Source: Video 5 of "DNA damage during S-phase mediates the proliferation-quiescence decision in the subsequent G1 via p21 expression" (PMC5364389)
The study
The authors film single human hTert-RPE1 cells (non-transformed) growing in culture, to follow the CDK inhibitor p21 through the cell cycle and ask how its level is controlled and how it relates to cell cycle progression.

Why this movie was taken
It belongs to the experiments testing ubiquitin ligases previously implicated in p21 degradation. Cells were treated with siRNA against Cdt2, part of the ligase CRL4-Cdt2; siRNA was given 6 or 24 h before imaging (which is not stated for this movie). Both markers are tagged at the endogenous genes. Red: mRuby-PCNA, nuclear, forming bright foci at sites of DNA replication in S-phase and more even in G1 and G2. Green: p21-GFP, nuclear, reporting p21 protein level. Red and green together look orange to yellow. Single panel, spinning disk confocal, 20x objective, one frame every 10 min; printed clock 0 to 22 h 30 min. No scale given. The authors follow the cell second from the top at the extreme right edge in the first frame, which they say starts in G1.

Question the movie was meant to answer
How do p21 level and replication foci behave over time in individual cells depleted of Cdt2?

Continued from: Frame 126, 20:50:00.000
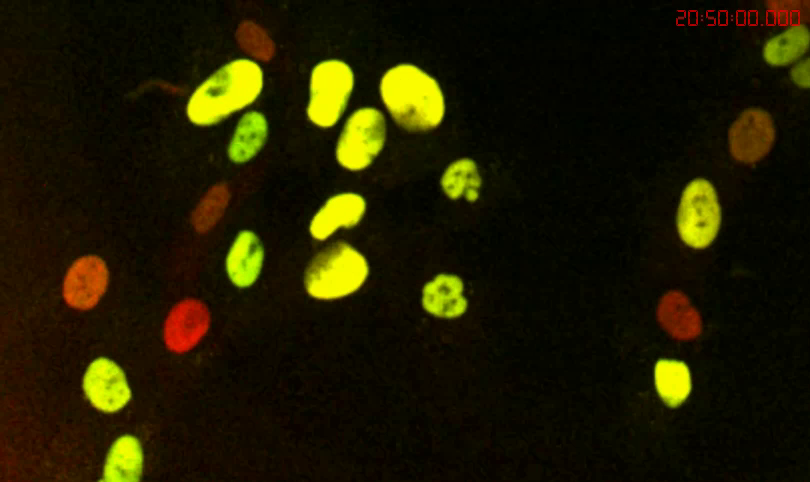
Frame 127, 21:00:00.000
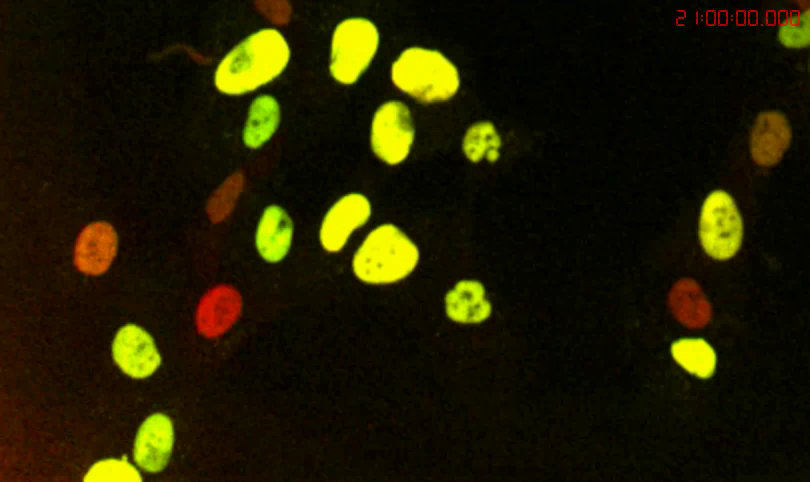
The p21-rich cells keep both markers and change only their nuclear posture. The large nucleus that had one dim side is almost uniformly bright again by 21:00, with only small dark spots, probably nucleoli. Recovery of p21 and PCNA together within 10 min supports a nucleus tilting and settling back, not local p21 loss and resynthesis. Its bean-shaped neighbour opens from a kink into a smooth curve as the two shift past each other, again showing elastic deformation. The angular nucleus at lower right also changes shape without releasing its markers, further weakening prophase.

The p21-carrying sisters move apart relative to each other, beyond a rightward shift shared by most nuclei that may be stage drift. An hour after re-forming, their nuclei remain lobed, so incomplete smoothing or missegregation stays possible.

The two cells that lost replication foci still show even PCNA and little p21, while the lower-left PCNA-rich cell has quadrupled its relative p21 since 18:00. The p21-poor sisters keep a low, steady p21 signal.

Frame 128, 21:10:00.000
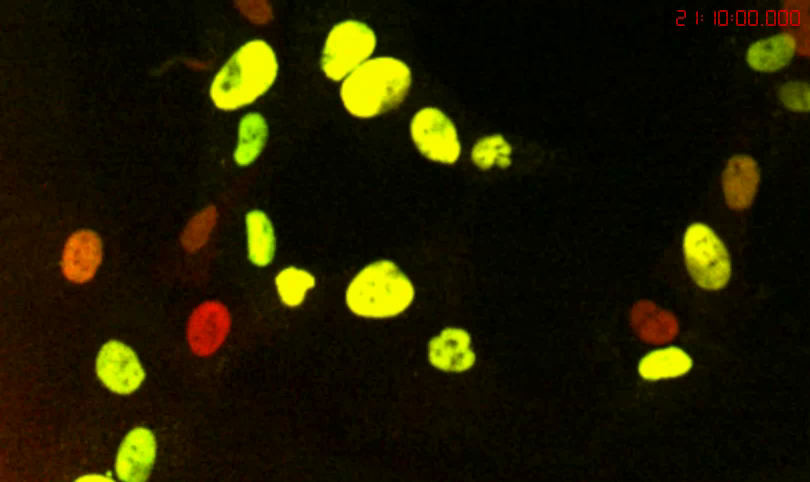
A p21-rich cell may be preparing to divide. Its bean-shaped nucleus, smoothly curved at 21:00, is by 21:10 much smaller, compact and notched, and it has moved away from the large nucleus that was pressing on it. Losing that contact should have let an elastically bent nucleus relax, so this collapse suggests active prophase condensation and cell rounding, much like the central cell just before it released its markers. p21 and PCNA both remain nuclear, so the envelope is still largely intact. Squeezing by migration or nuclear shrinkage before death would also fit. If this is prophase, high p21 is not blocking mitotic entry here either.

The dim p21-poor nucleus at the right creases into two joined lobes without regaining p21, probably bent by its moving neighbour. The other cell that lost its foci also stays p21-poor. The p21-carrying sisters separate further, still lobed 70 min after re-forming their nuclei, so slow smoothing alone looks less likely.

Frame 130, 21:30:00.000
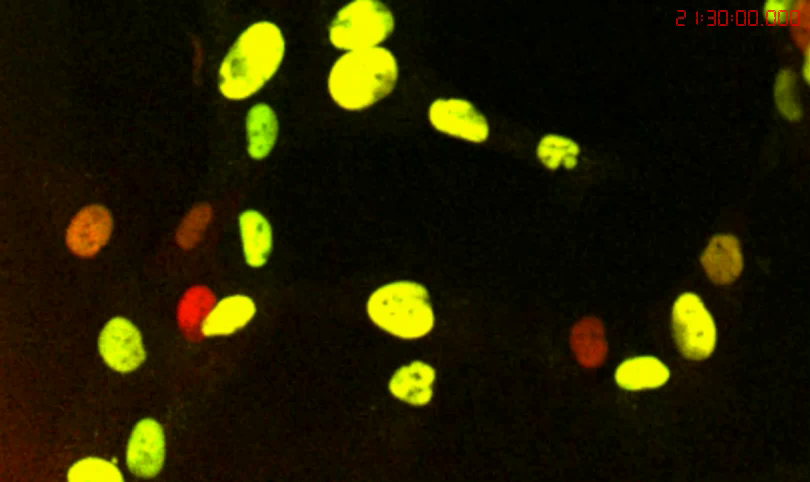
The compact p21-rich cell was not dividing: its notched nucleus re-expands into a smooth, elongated form by 21:20 and slides against the PCNA-rich, p21-poor nucleus by 21:30, keeping both markers throughout. The central cell released its markers within about 10 min of looking similar, so my prophase reading was wrong, and recovery also argues against death. Probably cytoskeletal forces squeezed or tilted the nucleus as the cell turned, and it then relaxed. This cell therefore gives no evidence that high p21 permits mitotic entry.

The dim p21-poor nucleus at the right also loses its two-lobed crease and is oval by 21:30, supporting reversible bending. Like the PCNA-rich nucleus, it remains p21-poor without clear foci; for this former S-phase cell, that extends the recovery lag to over an hour.

The p21-carrying sisters migrate further apart and keep p21. Both remain notched about 90 min after re-forming their nuclei, so the irregularity persists into G1; its cause remains unresolved.

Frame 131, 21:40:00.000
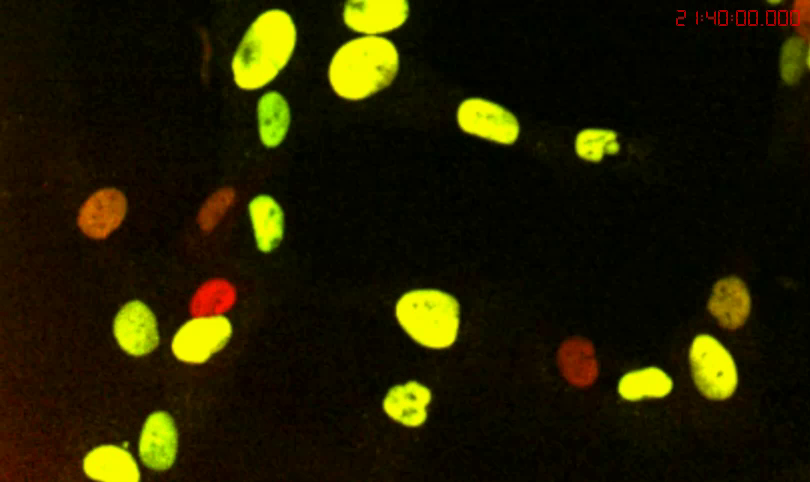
The cells mainly crawl past one another, with no visible change of cell-cycle state. The p21-rich nucleus that resembled prophase slides from beside to beneath its PCNA-rich, p21-poor neighbour. It stays smooth and keeps both markers, so squeezing or tilting remains the better explanation for its brief compaction. The two nuclei hold very different p21 levels while touching, again pointing to control within each cell.

Neither p21-poor nucleus shows clear foci or p21 recovery, about 80 min after the right-hand one lost its last clusters. Slow synthesis could explain this, but residual turnover by SCF-Skp2 or remaining Cdt2 would also fit, so the delay need not reflect slow synthesis alone.

The p21-carrying sisters keep p21 and irregular nuclei about 100 min after nuclear re-formation. One now shows small lobules gathered at one end of a main body, which favours incomplete nuclear fusion or missegregated chromatin, although rotation of a lobed nucleus could expose them. No mitosis is visible.

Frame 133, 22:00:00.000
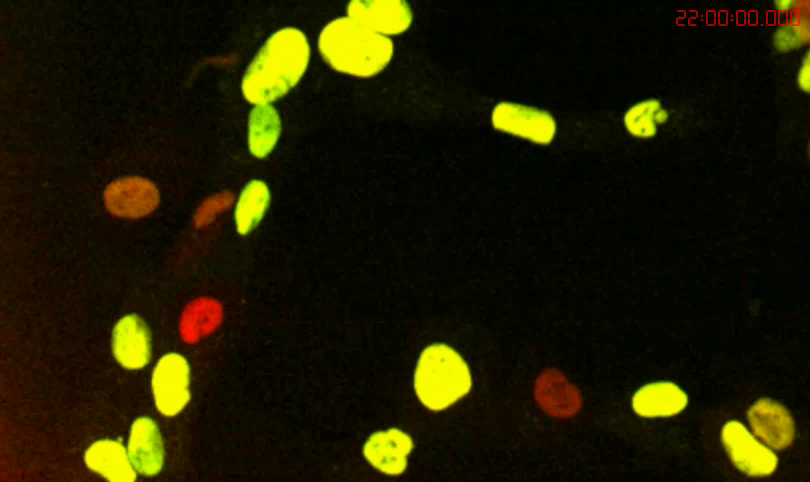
The cells keep migrating without a visible change of cell-cycle state, and p21 recovery remains stalled in the two cells last seen losing their foci. The PCNA-rich, p21-poor nucleus parts from its p21-rich neighbour by 21:50, and each keeps its own marker balance, so the p21 difference outlasts their contact. The right-hand p21-poor nucleus still shows even PCNA and little p21 about 100 min after losing its last foci. A lag this long makes clamp unloading look insufficient for rapid recovery; limited synthesis or continued turnover could both explain it. The lower-left PCNA-rich cell, which had regained p21 to about half its PCNA signal, now stops gaining, so recovery differs between cells.

The p21-carrying sisters move further apart and keep p21. Two hours after nuclear re-formation, one still has small lobules at the same end of its main body, making a passing view of a rotating nucleus less likely. Incomplete nuclear fusion or missegregation remains possible.

At lower right, a p21-rich nucleus curves as a moderate-p21 neighbour presses alongside, again suggesting crowding. No mitosis or new replication foci are visible.

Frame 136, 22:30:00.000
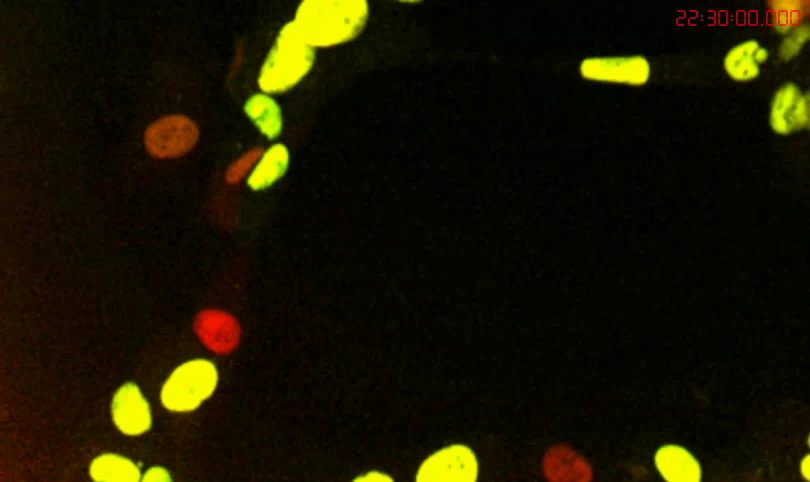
The cells spread away from one another around a widening cell-free space, with no visible change of cell-cycle state. Upper cells move up while lower ones move down, so stage drift alone cannot explain it. One p21-rich nucleus narrows into a wedge along its thin, faintly visible cell body, probably squeezed by cytoskeletal tension as the cell stretches.

Both former S-phase nuclei keep even PCNA and little p21, over two hours after foci were lost in the right-hand one. This fits G2 with limited p21 synthesis or continuing turnover, but the movie ends before recovery or division. The lower-left PCNA-rich cell loses a little of its regained p21. One p21-carrying sister still has lobules at one end after 2.5 h; the other is leaving the field.

Across the movie, p21 was still cleared under Cdt2 siRNA but often did not stay low. The followed cell cleared p21 at apparent S entry, let it return within about three hours, oscillated, and ends p21-rich, with even PCNA and undivided. Two other cells regained p21 before a round of foci and lost it again. SCF-Skp2 or residual Cdt2 could support the clearance; knockdown is not measured here.

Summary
Loaded PCNA marks replication sites and, in other work, presents p21 to CRL4-Cdt2 for destruction. This lets CDK activity rise during S phase, while p21 can rebuild afterwards. Here p21 was still cleared, but in several cells it did not stay low. The followed cell lost p21 from 02:50 to 04:40 as PCNA became mottled, an apparent S-phase entry. Its p21 then rose by 08:10, fell by 09:50, rose by 11:40, fell by 13:10 and climbed until it levelled off p21-rich at about 20:40; it never divided. A cell with coarse foci at 04:00 lost them and gained p21 by 05:40, then regained foci and lost p21 by 06:40. The central S-phase cell behaved more simply, staying p21-poor until its foci disappeared at about 09:20 and recovering by 12:00. Four cells divided by 02:50, another at about 04:50 and two more at 19:10-20:00; some carried p21 and passed it to their daughters. Nuclei whose p21/PCNA ratio exceeded 0.6 rose from about 30% in the first half hour to about 70% at the end, although migration changed which cells were in view.

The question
The movie answers this largely. Cells with clear foci usually had little p21 (00:00, 04:00, 06:40-09:00, 18:00-20:10), so turnover during replication is not abolished; SCF-Skp2 or residual Cdt2 could do this. What looks abnormal is that p21 returns before S phase is clearly over: in the followed cell by 08:10, in the cell whose foci came back, and probably in the lower bright nucleus (03:00-05:40) and the lower-left cell (18:30 onward). PCNA foci fade or mottling smooths as p21 returns, and strong foci reappear as it falls in two of these cells. This fits weakened CRL4-Cdt2 activity, with p21 and replication opposing each other, but order alone does not show which causes which. In the paper's unperturbed movie, nuclei with foci have uniformly low p21 and only about one nucleus in eight is p21-rich; display scaling may differ. p21 also rises and falls there, but in small newborn nuclei before foci form, so a rise in G1 is normal. Replication at high p21 could be missed in near-saturated nuclei, and knockdown is not measured.

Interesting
First, the followed cell's p21 oscillated with a period of about 3.5 h. Pulsed p53-driven synthesis, or turnover that restarts whenever replication resumes, could explain this. I am confident of the oscillation, less of the cause; a p53 reporter, Skp2 co-depletion and EdU pulses at p21 peaks and lows would separate them.

Second, foci returned in one cell after p21 had risen (05:40-06:40). A pause within S, or re-replication caused by stabilised Cdt1, which Cdt2 depletion is known to allow (PMC8871960), would fit. My confidence is moderate; measure DNA content, and co-deplete Cdt1 or p21.

Third, p21 recovery after replication varied. The central cell recovered over about three hours, while the right-hand cell remained p21-poor from focus loss at 20:20 to 22:30. Differences in p53-driven synthesis or residual turnover are possible. I am moderately confident; p53 knockdown and single-cell p21 half-life measurements would test this. One p21-carrying daughter also kept lobules to 22:30; filming chromosomes and lamin would show whether chromatin missegregated.

